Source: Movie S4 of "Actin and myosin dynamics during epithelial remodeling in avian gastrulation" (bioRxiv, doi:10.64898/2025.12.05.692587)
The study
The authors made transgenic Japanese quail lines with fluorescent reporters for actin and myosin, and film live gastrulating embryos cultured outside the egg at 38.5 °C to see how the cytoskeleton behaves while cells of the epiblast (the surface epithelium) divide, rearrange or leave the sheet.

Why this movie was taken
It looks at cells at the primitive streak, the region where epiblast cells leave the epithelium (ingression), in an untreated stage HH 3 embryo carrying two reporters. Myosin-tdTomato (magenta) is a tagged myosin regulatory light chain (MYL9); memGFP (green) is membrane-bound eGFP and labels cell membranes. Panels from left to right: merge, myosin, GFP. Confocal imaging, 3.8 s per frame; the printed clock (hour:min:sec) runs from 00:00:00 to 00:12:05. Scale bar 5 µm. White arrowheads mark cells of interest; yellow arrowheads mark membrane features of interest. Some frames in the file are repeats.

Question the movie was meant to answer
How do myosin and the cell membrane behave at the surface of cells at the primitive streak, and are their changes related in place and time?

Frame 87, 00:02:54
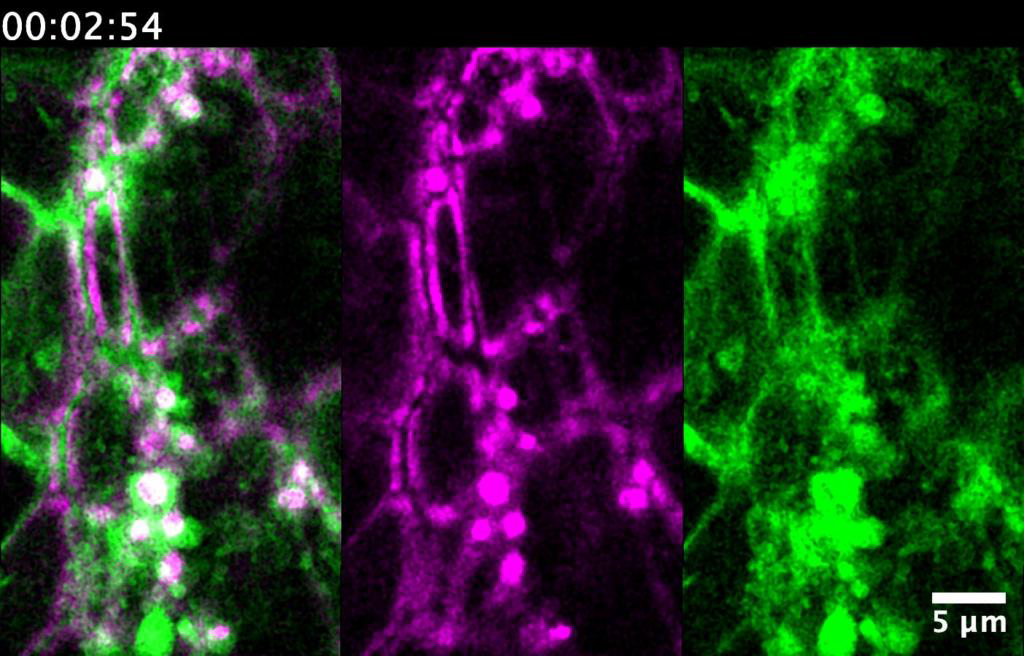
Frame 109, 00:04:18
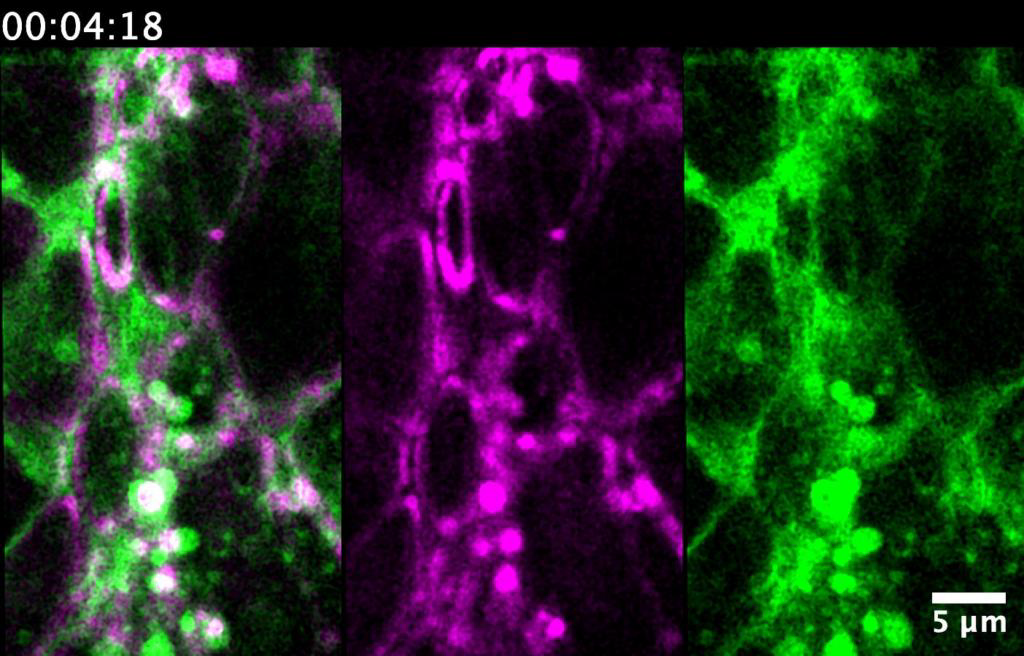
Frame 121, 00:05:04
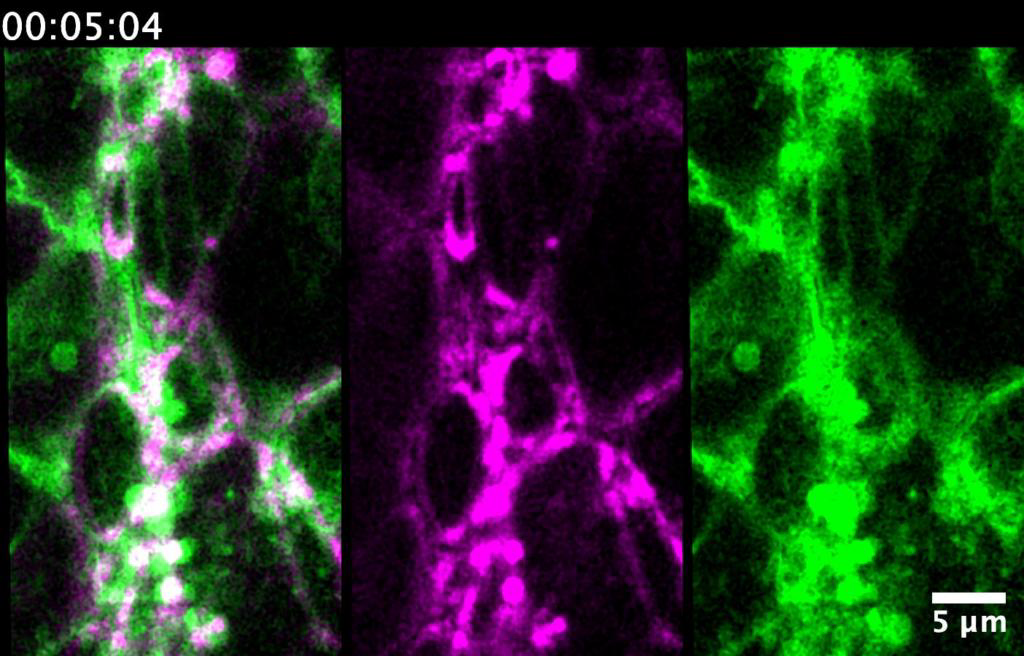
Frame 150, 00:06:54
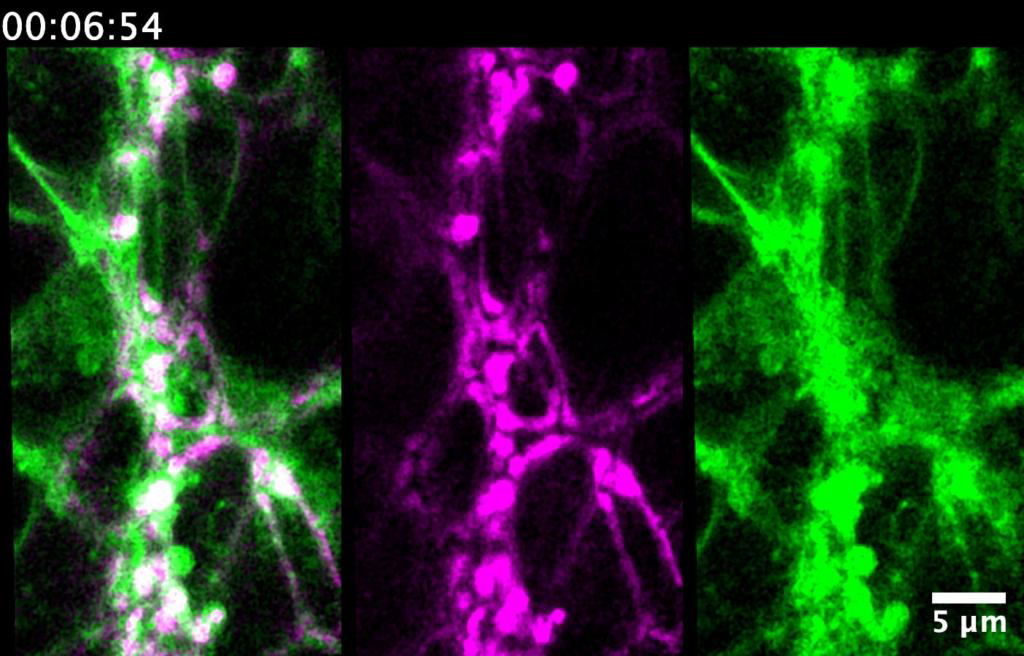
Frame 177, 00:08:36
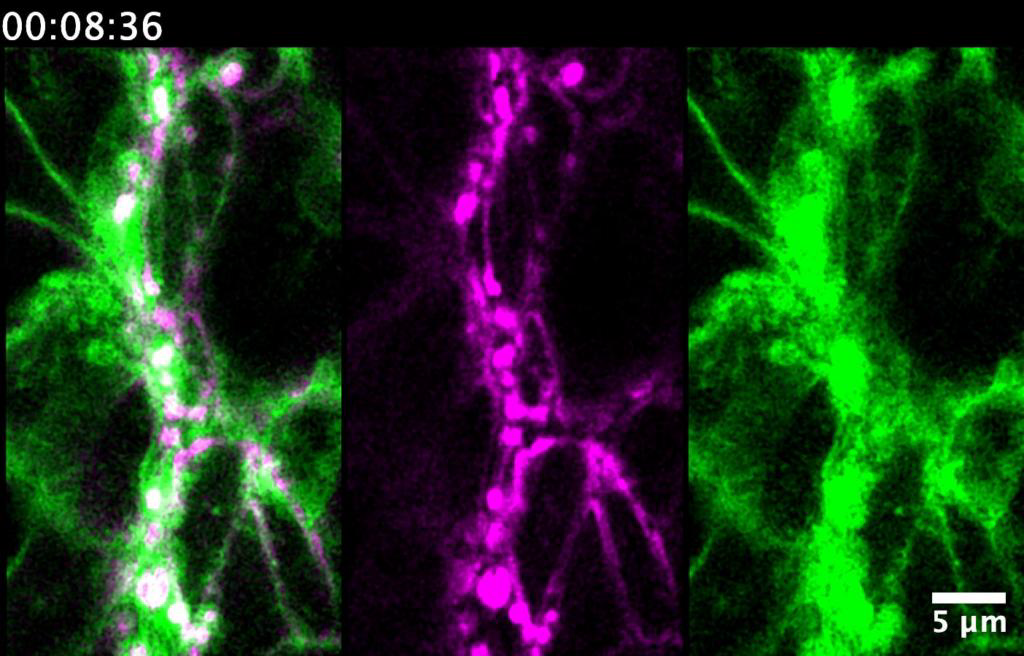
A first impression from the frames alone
A long apex closes mainly end-to-end: one thickened myosin tip travels along the cell, pauses, then meets the other tip. Frames: the lower ends of the two side cables join into a thick U (about 03:05), which retreats steadily while width changes much less. It compacts to a ball (about 06:16), nearly stalls, resumes after about 07:28 and merges with the upper spot by about 09:00. A cable beside it later shortens from the same end. Established: apical constriction is usually described as isotropic or as pulsed shrinkage of individual junctions. Inference: one vertex may be mobile and the other anchored, so the cell zips shut along the streak axis. This polarity would leave little surface gap while neighbours reseal. One plane and few cells limit the claim.

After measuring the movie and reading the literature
A long closing cell retracts mostly from one end
In one long, narrow cell leaving the surface of a quail gastrula, the myosin ring shortens for over two minutes almost entirely from its lower end, but other leaving cells that could be measured did not share one pattern, and why this end moves is untested.

What could not be tested comes first: there is no depth information, junction marker, force measurement or marked embryo axis for this movie, so the cause of the behaviour is open. Tissue motion was fully subtracted for one cell only.

At the quail primitive streak, cells leave the sheet by shrinking their outer surface. In the target cell, a long narrow one, the lower myosin tip moves 6.6 um in 138 s relative to its surroundings, while the upper spot moves 0.6 um, about the error. The tip thickens and brightens, almost stalls, and the two spots later join. No frame repeats fall in this window. The observation stands for this cell.

Its reading as directional zipping does not. In the last phase the upper spot moves 1.6 um and the lower tip 0.7 um, and the spots may by then be residual clusters. Of five ingressing apices measured, two shorten mainly from one end, both in this movie; the second is uncorrected for drift, later moves at its other end, and is not seen to close. One in S5 is biased about two to one, by eye, from the paper's own kymograph. Two in S6 shorten from both ends once nearby landmarks are allowed for. So neither of the two testable other movies repeats it clearly.

Shortening along the length is in itself ordinary. A ring under uniform tension with this starting shape loses length and keeps most of its width. The same calculation predicts equal motion at both ends and less narrowing than seen, so it leaves the asymmetry unexplained. Uneven holding of the two ends is my best guess. Myosin near the lower end does fall, but the measuring box was fixed, touched the cell's own end early on, and refilled by frame 114, so it does not show release before retreat. Tilting of the lower end and shear from neighbours remain possible.

Membrane signal in the vacated area rises from 59 to 165 and goes on rising afterwards, more widely in the column. That fits the gaps and blebs the authors report, and does not fit the idea that this closure leaves little gap.

The paper describes the belt, elongated cells becoming round, steady constriction at a rate that mine matches, and unequal ends in one kymograph without comment. Mouse streak cells already show asynchronous shrinkage of the junctions of one apex. What remains new is one well-resolved example of a long apex retracting mainly from one end.

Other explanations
1. Planar-polarised zipping along the streak axis (first reader), about 5%. For: the target, the lower marked cell and the neighbouring cable in S4 all move upward at some stage. Against: 2 of 2 S6 cells shorten from both ends and the S5 bias is the other way on screen; in both S4 cells the upper end moves later; axis unknown.

2. Lower end tilts or sinks out of the imaged layer, about 20%. Methods say quantified images were maximum projections; whether S4 is one is not stated. The sharp, brightening U is against simple focus loss. Not excluded without z.

3. Neighbours push or shear the lower end upward, or the two linked S4 cells pull on each other, about 15%. Tissue around the tip diverges in f90-126 (upper landmark -1.1 um, lower +1.3 um). Not separable here.

4. Late merger is fusion of two residual myosin clusters rather than two tips of one cell; about 50%, for the late phase only. The upper spot is already separate above the loop at f60.

5. Drift or display artefact, under 3%.

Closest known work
Nearest: PMC10171865 (opened by passages), mouse streak ingression, 41 cells from 4 embryos. Same: asynchronous shrinkage of the junctions of one apex, with anisotropic actomyosin. Differs: pulsed over 25-90 min, no trend in elongation or orientation; no travelling end in the passages I read. What is left as new: a single quail apex whose long ring retracts mainly from one end for about two minutes.

PMC6037471 (opened by passages): Drosophila vertices of a contracting interface move independently; intercalation, not ingression.

PMC13121753 (opened by passages): quail junctional neural tube ingression with apical constriction; area measured, later stage.

PMC10709429 (abstract listing only): asymmetric cytokinetic ring closure under uneven mechanical constraint in C. elegans.

PMC7033729 (abstract listing only): directional junction tension in chick at streak onset; no ring closure.

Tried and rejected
Tissue drift as the cause in the target: rejected by landmark subtraction. A fixed upper end throughout: rejected. Shared direction across movies: not found. My own earlier reading that the lower S6 cell is one-ended: withdrawn, since nearby landmarks move almost as far as its upper edge. Loss of a myosin bridge before retreat: withdrawn as a timing claim, since the fixed box included or touched the cell's own end. Isotropic shrinkage as the expected baseline: rejected by the uniform-tension calculation. 'Little surface gap': not supported, given membrane signal in the vacated area and the paper's gaps with blebs. Segmentation is unreliable for the target after f138 and patchy for the lower cell after f123.

